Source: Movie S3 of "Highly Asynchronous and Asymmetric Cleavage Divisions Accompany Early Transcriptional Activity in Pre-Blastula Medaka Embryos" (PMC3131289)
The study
The authors examine the cleavage-stage divisions of the fish medaka (Oryzias latipes, Carbio strain) before the midblastula transition: the timing of divisions, cell shape and volume, and the start of transcription. Embryos are sorted by how symmetric their cleavage furrows are at the 4-cell stage.

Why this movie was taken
It follows a living embryo chosen because its division from 2 to 4 cells was asymmetric; a companion movie shows a symmetrically divided one. The egg was injected with mRNA for Histone2B-eGFP, which labels chromatin, so nuclei and condensed chromosomes can be followed. Single greyscale channel, one panel, confocal; embryo in low-melting agarose, animal pole facing the objective. Frames probably are projections of stacks (not stated for the movie). One stack every 4.107 min, 119 frames, from 4 cells to about 1000-2000 cells. The printed clock runs from 00:00:00 to 00:08:04, which fits days:hours:minutes (about 8 h). No scale given.

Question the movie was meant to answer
In an embryo with an asymmetric early cleavage, how are later divisions arranged in time and across the embryo?

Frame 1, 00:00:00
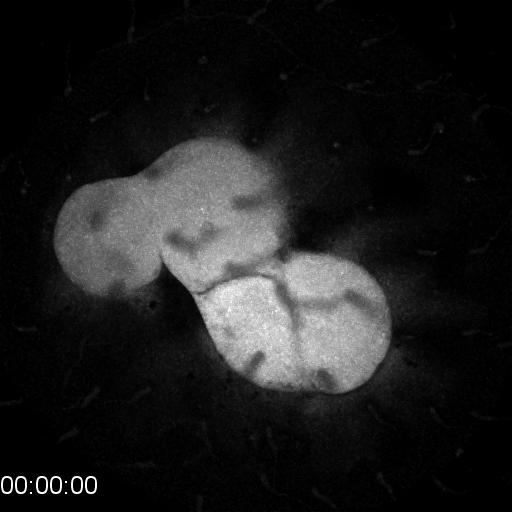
A medaka egg cleaves meroblastically: furrows partition only the disc of cytoplasm at the animal pole, which sits on an uncleaved yolk. In fish generally, early blastomeres cycle rapidly between DNA replication and mitosis with almost no growth, relying on maternal mRNA and protein, so each division makes smaller cells. In other medaka embryos, anaphases are well synchronous until the 16-cell stage (PMC10834446). Here the injected mRNA is translated into Histone2B-eGFP, which should concentrate on chromatin and report when each cell enters and leaves mitosis. The test is whether an unequal early cleavage is followed by divisions that differ in timing or position among the descendants.

The embryo now has about four blastomeres, in a bent, elongated array rather than a square. A clear furrow separates two pairs. One pair is split by a second furrow, while the other shows mainly a waist between its lobes, so its partition may be incomplete or out of view. Broad dark bars, including one across the outermost cell, look like shadows of material above the cells rather than furrows. Histone2B-eGFP is still almost wholly diffuse in the cytoplasm; one tiny spot in the inner cell of the dimmer pair may be condensed chromosomes, but the other cells cannot be staged. One pair is brighter, probably because it inherited more of the mRNA or protein, although depth could contribute.

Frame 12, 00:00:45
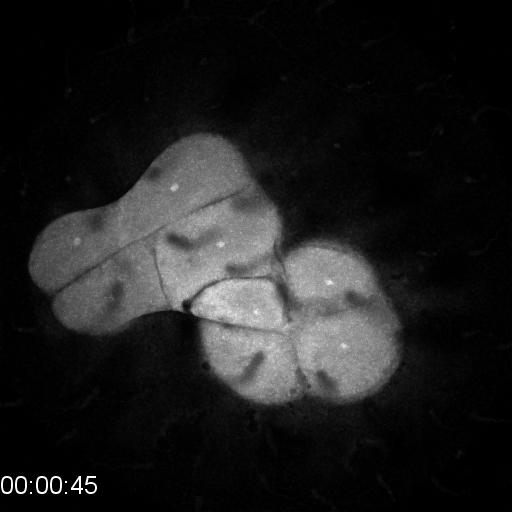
The embryo has gone through a cleavage round, from about four blastomeres to nearly eight, and the halves already cleave in order: dimmer half, then the brighter inner cell, then the outermost cell. In the dimmer half, Histone2B-eGFP first showed mitosis as a tiny bar in the inner cell at 4–12 minutes, with a fainter one in its outer neighbour by 12 minutes, probably metaphase plates. The missing partition between these cells appeared at the same time, so it was late or hidden earlier. Around 24–28 minutes a new furrow spread from that partition, roughly at right angles to it, and by 33 minutes it cut both cells in one straight line, as expected if each spindle turns about 90° from the last.

The brighter inner cell began to furrow at about 33 minutes and was clearly cut by 37. The outermost cell's own furrow is only now becoming visible, about 15–20 minutes after the leaders', although its two chromatin spots had appeared by 37 minutes. It forms beside the broad dark line, which is a shadow: that line keeps its place as membranes shift.

Histone2B-eGFP marks compact chromatin in six places, probably re-forming nuclei; accumulating reporter may help reveal them.

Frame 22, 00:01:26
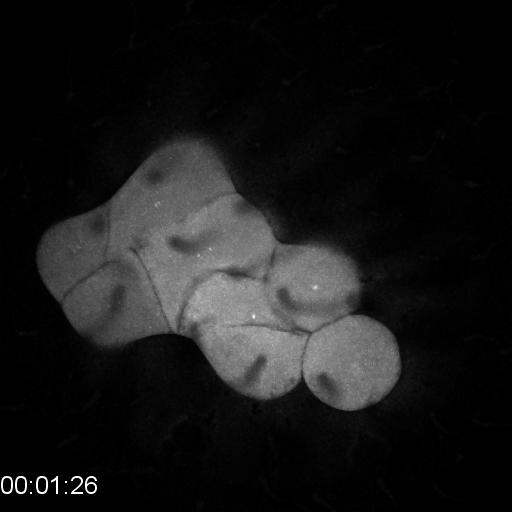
The eight blastomeres have passed through interphase and are entering the next mitosis, with the dimmer half ahead. The outermost cell's furrow was complete by about 0:53–0:57, so the last cell to cleave separated as the leaders' nuclei were already swelling. The spots seen at 45 minutes now look like re-forming nuclei, because several swelled over the next 8–20 minutes, some becoming lobed; such lobes would fit separately enveloped chromosome groups merging.

In the dimmer half, Histone2B-eGFP compacted by about 1:05. The inner cell held a bar at 1:13–1:18, probably a metaphase plate, which has become two separated chromatin spots, consistent with anaphase; its outer neighbour shows a similar close pair. In the brighter half, two end cells still had broad nuclei at 1:18. One has now condensed, while the other's chromatin has nearly vanished, perhaps dispersed or out of focus. The lag is roughly 8–20 minutes, similar to the furrow lag of the previous round; its cause is not shown.

Blastomeres have rounded and shifted contacts. No new furrows are visible yet.

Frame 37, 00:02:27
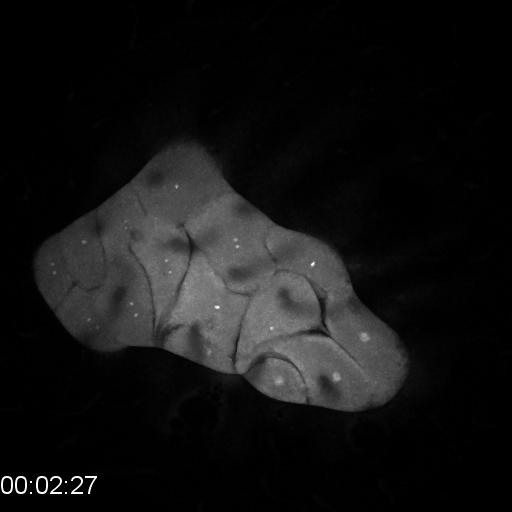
The embryo has completed the 8-to-16-cell round and entered the next mitosis as a staggered wave, from the former dimmer half toward the brighter outer end. The round itself ended in that order. By 1:38 the dimmer half had new furrows, while brighter-half cells were still separating chromatin and the outermost held a probable metaphase plate, so its chromatin was not lost at 1:26. Its furrow appeared by 1:54.

Histone2B-eGFP nuclei then swelled across the embryo as cells flattened together. Compact plates in the dimmer half at 2:19 have become close pairs, indicating anaphase. Central cells now hold condensed chromatin, one plate-like, while the far end keeps broad interphase nuclei. The lag there already exceeds 8 minutes; whether it is growing is unclear.

The inner dimmer-half lineage took about an hour between anaphases. The order could reflect inherited phase offsets, slightly different cycle lengths or a signal passing between neighbours; these frames do not separate them.

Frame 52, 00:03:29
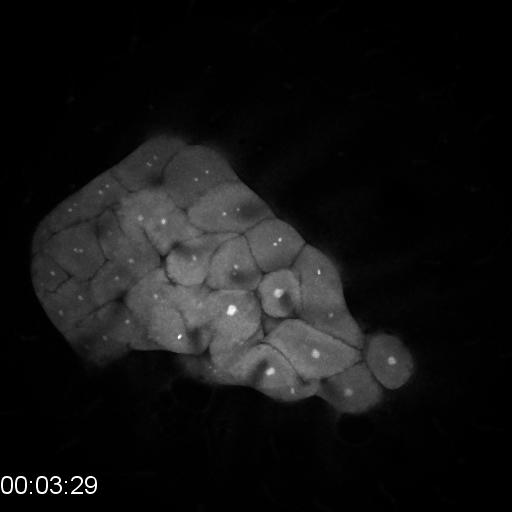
The embryo has finished the 16-to-32-cell round and is into the next mitosis, again led by the dimmer half. Furrows had cut the leading and central cells by 2:48, when the far end was only separating chromatin, about 20 minutes after the leaders; distal furrows became clear around 3:08, leaving rounded cells with narrow contacts. Histone2B-eGFP nuclei re-formed and swelled in that order.

Now many dimmer-half cells hold separated chromatin pairs, consistent with anaphase or later, about an hour after their last. Along the central edge, one sister has a close pair and the other a plate, while distal nuclei remain broad. This resembles the 2:27 pattern, so much of the offset is carried from cycle to cycle.

It may not be a simple sweep. Two central sisters, born at an anaphase near 2:44, still hold interphase nuclei, one of them already the largest and brightest in the embryo. Cells of the edge lineage and an adjacent inner cell, whose parents divided only about four minutes earlier, are in mitosis or have condensed. The pair could be starting a longer cycle than their neighbours, but so small a head start cannot yet prove it; the cause is not shown.

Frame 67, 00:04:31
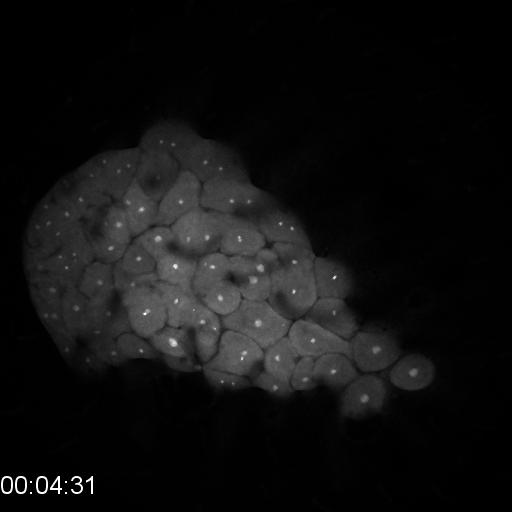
The embryo has completed the 32-to-64-cell round and is in the next mitosis, again ordered toward the outer end. In the dimmer half, Histone2B-eGFP nuclei re-formed by 3:41–3:49, condensed around 4:10, began anaphase around 4:14–4:26 and now show many separated pairs, so its cycle is about 55 minutes. Far-end cells entered anaphase around 3:45–3:49, rounded up as separate daughters, and again hold broad interphase nuclei. They followed the leaders by roughly 20–25 minutes, so this lag looks largely carried over. The outer edge captures the gradient: wide pairs, then closer pairs, then a plate, then broad nuclei.

The central exception is now stronger. Of two sisters born near 2:44, one rounded up and separated its chromatin at about 3:54; the other kept an exceptionally large nucleus to 3:58, reached a plate at 4:06–4:10 and divided at about 4:14. Their cycles lasted about 70 and 90 minutes, while a neighbour born at 2:40 divided after less than an hour. Sisters thus diverge, adding local cycle lengthening to the inherited offset; its trigger is not visible.

In the leading half, one cell appears to hold two nuclei with no furrow between them; both divided together, giving four chromatin groups at 4:26. Failed cytokinesis is possible, though cells stacked in depth could look alike.

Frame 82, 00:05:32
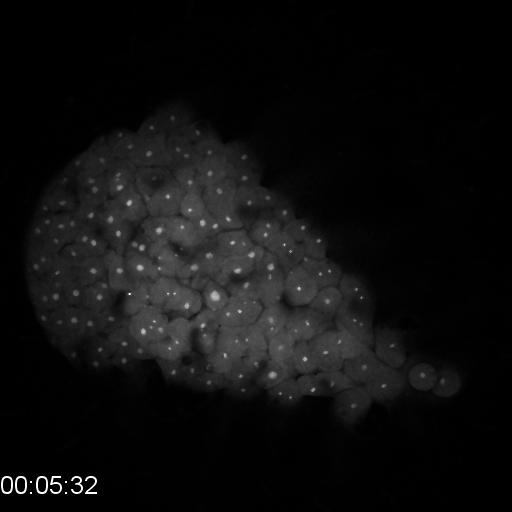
The embryo has finished the nominal 64-to-128-cell round, and the next mitosis has already passed through its leading half. There, Histone2B-eGFP nuclei re-formed by 4:39, swelled, and became small chromatin spots and pairs around 5:12–5:20; most are now rounded single nuclei. Mitoses in this half are about 50–55 minutes apart, close to the previous round, so whole-embryo slowing has not begun.

Far-end cells divided at about 4:40–4:50, still held broad nuclei at 5:20, and now include compact or plate-like chromatin, with close pairs nearby. The outermost have still not separated chromatin, some 15–20 minutes after the leaders' anaphase, so the lag has not shrunk and may be growing slightly.

The clearest departure is a small, rounded central cell, a daughter of the cell whose cycle lasted about 90 minutes. Since its birth near 4:14 its nucleus has enlarged and brightened without dividing while its neighbours went through mitosis. About 75 minutes without division, following a slow parental cycle, suggests that the delay may run in the lineage, perhaps from incomplete replication, damage or extra DNA; the reporter cannot show which. This strengthens the case for cell-specific timing within the wave.

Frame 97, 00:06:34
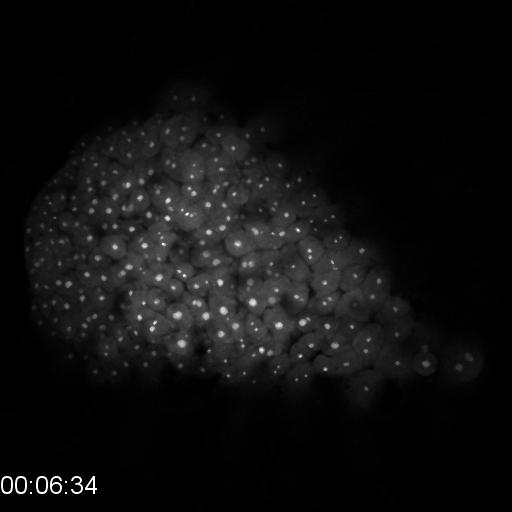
The embryo has completed the nominal 128-to-256-cell round, and the leading half has passed through the next mitosis as well. There, Histone2B-eGFP nuclei swelled until about 6:01, gave way to compact spots and pairs around 6:09–6:21, and are now small and more numerous. That is about an hour after the previous mitosis, at most a slight lengthening. Far-end cells divided at about 5:40–5:49, roughly 25 minutes behind the leaders, and are now condensing again.

The wave is more uneven. Along the edge between the two halves, cells have close chromatin pairs, while many central cells keep large, bright interphase nuclei. One rounded central cell, whose nucleus can be followed back to about 5:16, enlarged it without dividing while neighbours divided, and only now begins to condense it. Its cycle already exceeds 75 minutes, which mixes local lengthening with the inherited lag. A rising nucleus-to-cytoplasm ratio lengthens cycles in other embryos (PMC10978805), but its role here is untested.

The enlarged nucleus noted at 5:32 became broader and dimmer by 5:53. A rounded cell at the same place then formed a compact bar at 6:09 and a pair by 6:13. If this is the same cell, as seems likely, it divided after about two hours, so the cycle was delayed rather than arrested; the tracking is uncertain across 5:53–6:05.

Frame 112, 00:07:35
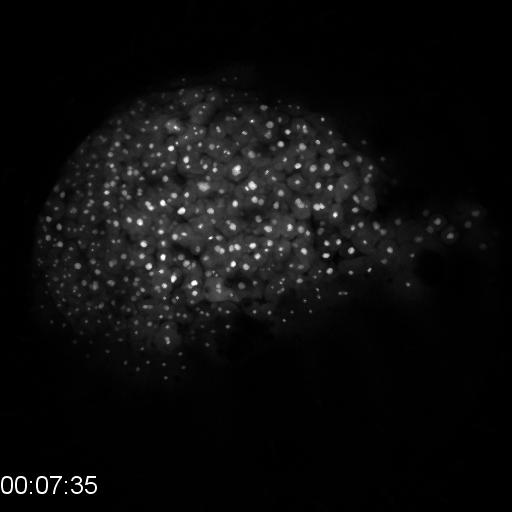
The embryo has completed the nominal 256-to-512-cell round, and the next mitosis has crossed the leading half. Far-end cells had small chromatin spots and pairs at about 6:38–6:50, then regrew broad Histone2B-eGFP nuclei. Meanwhile leading-half nuclei swelled until about 7:07 and gave way to small spots at 7:15–7:23; they are now small and more numerous. At 7:15 some nuclei on the leading half's outer rim still looked broad while those further in had changed, and the rim is only now finishing, so the wave probably does not start at the extreme edge.

Leading mitoses are now about 65–75 minutes apart against 50–60 earlier, so this half is slowing gradually, without an abrupt step. Most central and far-half cells still hold broad interphase nuclei, but small pairs along one margin suggest mitosis is entering there too. The half-to-half offset thus persists after many divisions. Transcription cannot be read from this reporter.

The slow central cell held condensed chromatin from 6:34 to at least 6:50, unusually long here. Beside it, two chromatin groups that had separated in anaphase moved back together and swelled by 6:50 into a double nucleus, consistent with failed cytokinesis or cell fusion.

The far half has also become blunter, leaving a narrow trail of cells; rearrangement and embryo movement could both contribute.

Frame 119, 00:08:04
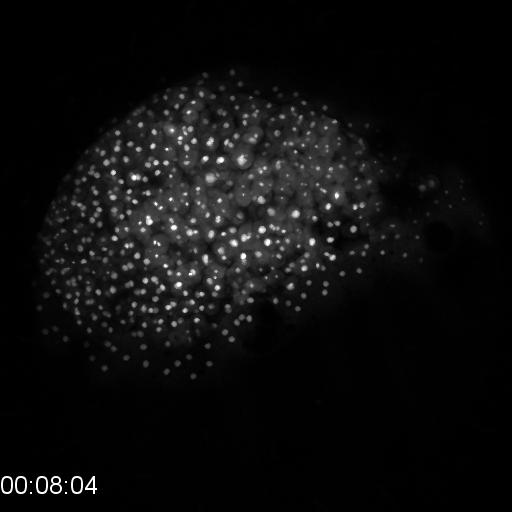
The embryo ends with its halves nearly in opposite parts of the cell cycle. Across the leading half and along the margin that held chromatin pairs at 7:35, Histone2B-eGFP nuclei have regrown into round interphase nuclei. Meanwhile, much of the far half has entered or passed through mitosis: by about 7:48–8:04 its broad nuclei gave way to small spots and close pairs, including in most trailing cells.

The far half was last at this stage near 6:45, so its cycle took roughly 65–70 minutes, about the same as the leaders' latest one. Its lag behind the main leading front, which divided around 7:20, is about 25–30 minutes, little changed over the last three rounds. Both halves have therefore slowed together, and the offset between them still looks carried over rather than widened by a slower far half.

Central cells remain mixed, with scattered small spots beside broad nuclei. Two especially large nuclei, one of them double-lobed, persist throughout the interval without visibly dividing. Large, polyploid-like nuclei are known in other medaka blastulae, where they were attributed to cell fusion (PMC10834446), so extra DNA is as plausible here as a simple delay. Lengthening and desynchronization are expected near the midblastula transition in fish, but this reporter cannot show whether transcription, checkpoint signalling or nucleus-to-cytoplasm ratio is responsible.

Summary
The medaka embryo partitions a disc of cytoplasm on an uncleaved yolk by rapid divisions, probably run largely on maternal supplies, and Histone2B-eGFP reports each mitosis. The embryo starts (0:00) as about four blastomeres in a bent, elongated array. The half that begins dimmer cleaves first already in the 4-to-8-cell round: its furrows form at 0:24–0:33, the outermost cell's only at 0:41–0:53. Each later round crosses the embryo from that half toward the brighter outer end. The far end lags by roughly 20 minutes at 2:27–3:49 and 25–30 minutes from about 5:40 to the end. Leading cells divide every 50–60 minutes, their nuclei swelling, condensing and re-forming at smaller size; the last cycles lengthen to about 65–75 minutes in both halves. Some central cells break the pattern: sisters born near 2:44 take about 70 and 90 minutes, and a daughter of the slower one probably takes about two hours. By 8:04 the leading half is in interphase while much of the far half is in or just past mitosis.

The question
The movie answers the descriptive question fairly clearly: after the asymmetric cleavage, divisions are not synchronous but follow a repeated, position-ordered wave along the long axis. Frames at 1:26, 2:27, 3:29 and 4:31 show it best. At 4:31 the outer edge runs from separated chromatin pairs through a plate to broad interphase nuclei, and 8:04 shows the halves out of phase. In the symmetric companion (Movie S2), opposite sides divide within about 8 minutes of each other in its later rounds, and the centre leads the rim by 4–9 minutes; its cycles are also about 55–60 minutes and lengthen late. So the end-to-end lag distinguishes this embryo, while the late slowing is shared. It answers the mechanism only partly. The persistent lag with similar cycle lengths in both halves suggests phase inherited by lineage, but slow central cells add local control. One embryo of each kind cannot show that asymmetry caused the wave; replicates are needed.

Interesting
1. A slow central lineage keeps large, bright nuclei while neighbours divide (3:29–4:10, then 4:31–5:49). A rounded cell at the same place divides at 6:13, so delay rather than arrest is likely. Replication delay or extra DNA could explain it; a checkpoint is less obvious, because spindle checkpoints are weak or absent in early fish cleavage (PMC4351100). The delay is fairly certain, its cause unknown. Lineage tracking with a replication reporter, DNA quantification and Chk1 inhibition would test this.

2. The half that starts brighter divides later. Unequal inheritance of injected mRNA, or of maternal cell-cycle factors, could contribute; so could cell volume. But brightness alone is a poor predictor: in the companion embryo the bright centre leads the dimmer rim, and here the brightest inner cell at 4 cells cleaves before its dimmer outer neighbour. Causation is speculative, and brightness may partly reflect depth. Varying the mRNA dose, measuring volumes and imaging embryos with another reporter would separate these.

3. Some cells seem to end up with two nuclei. A leading cell shows two that divide together into four groups (4:26), and a central anaphase pair separates by 6:30, then closes into one double nucleus (6:50). Failed cytokinesis or cell fusion is possible; fusion was proposed for large, polyploid-like nuclei in other medaka blastulae (PMC10834446). The closing pair is fairly certain, its explanation a guess, because overlapping cells could look the same. Membrane labelling, DNA content and full stacks would test it.

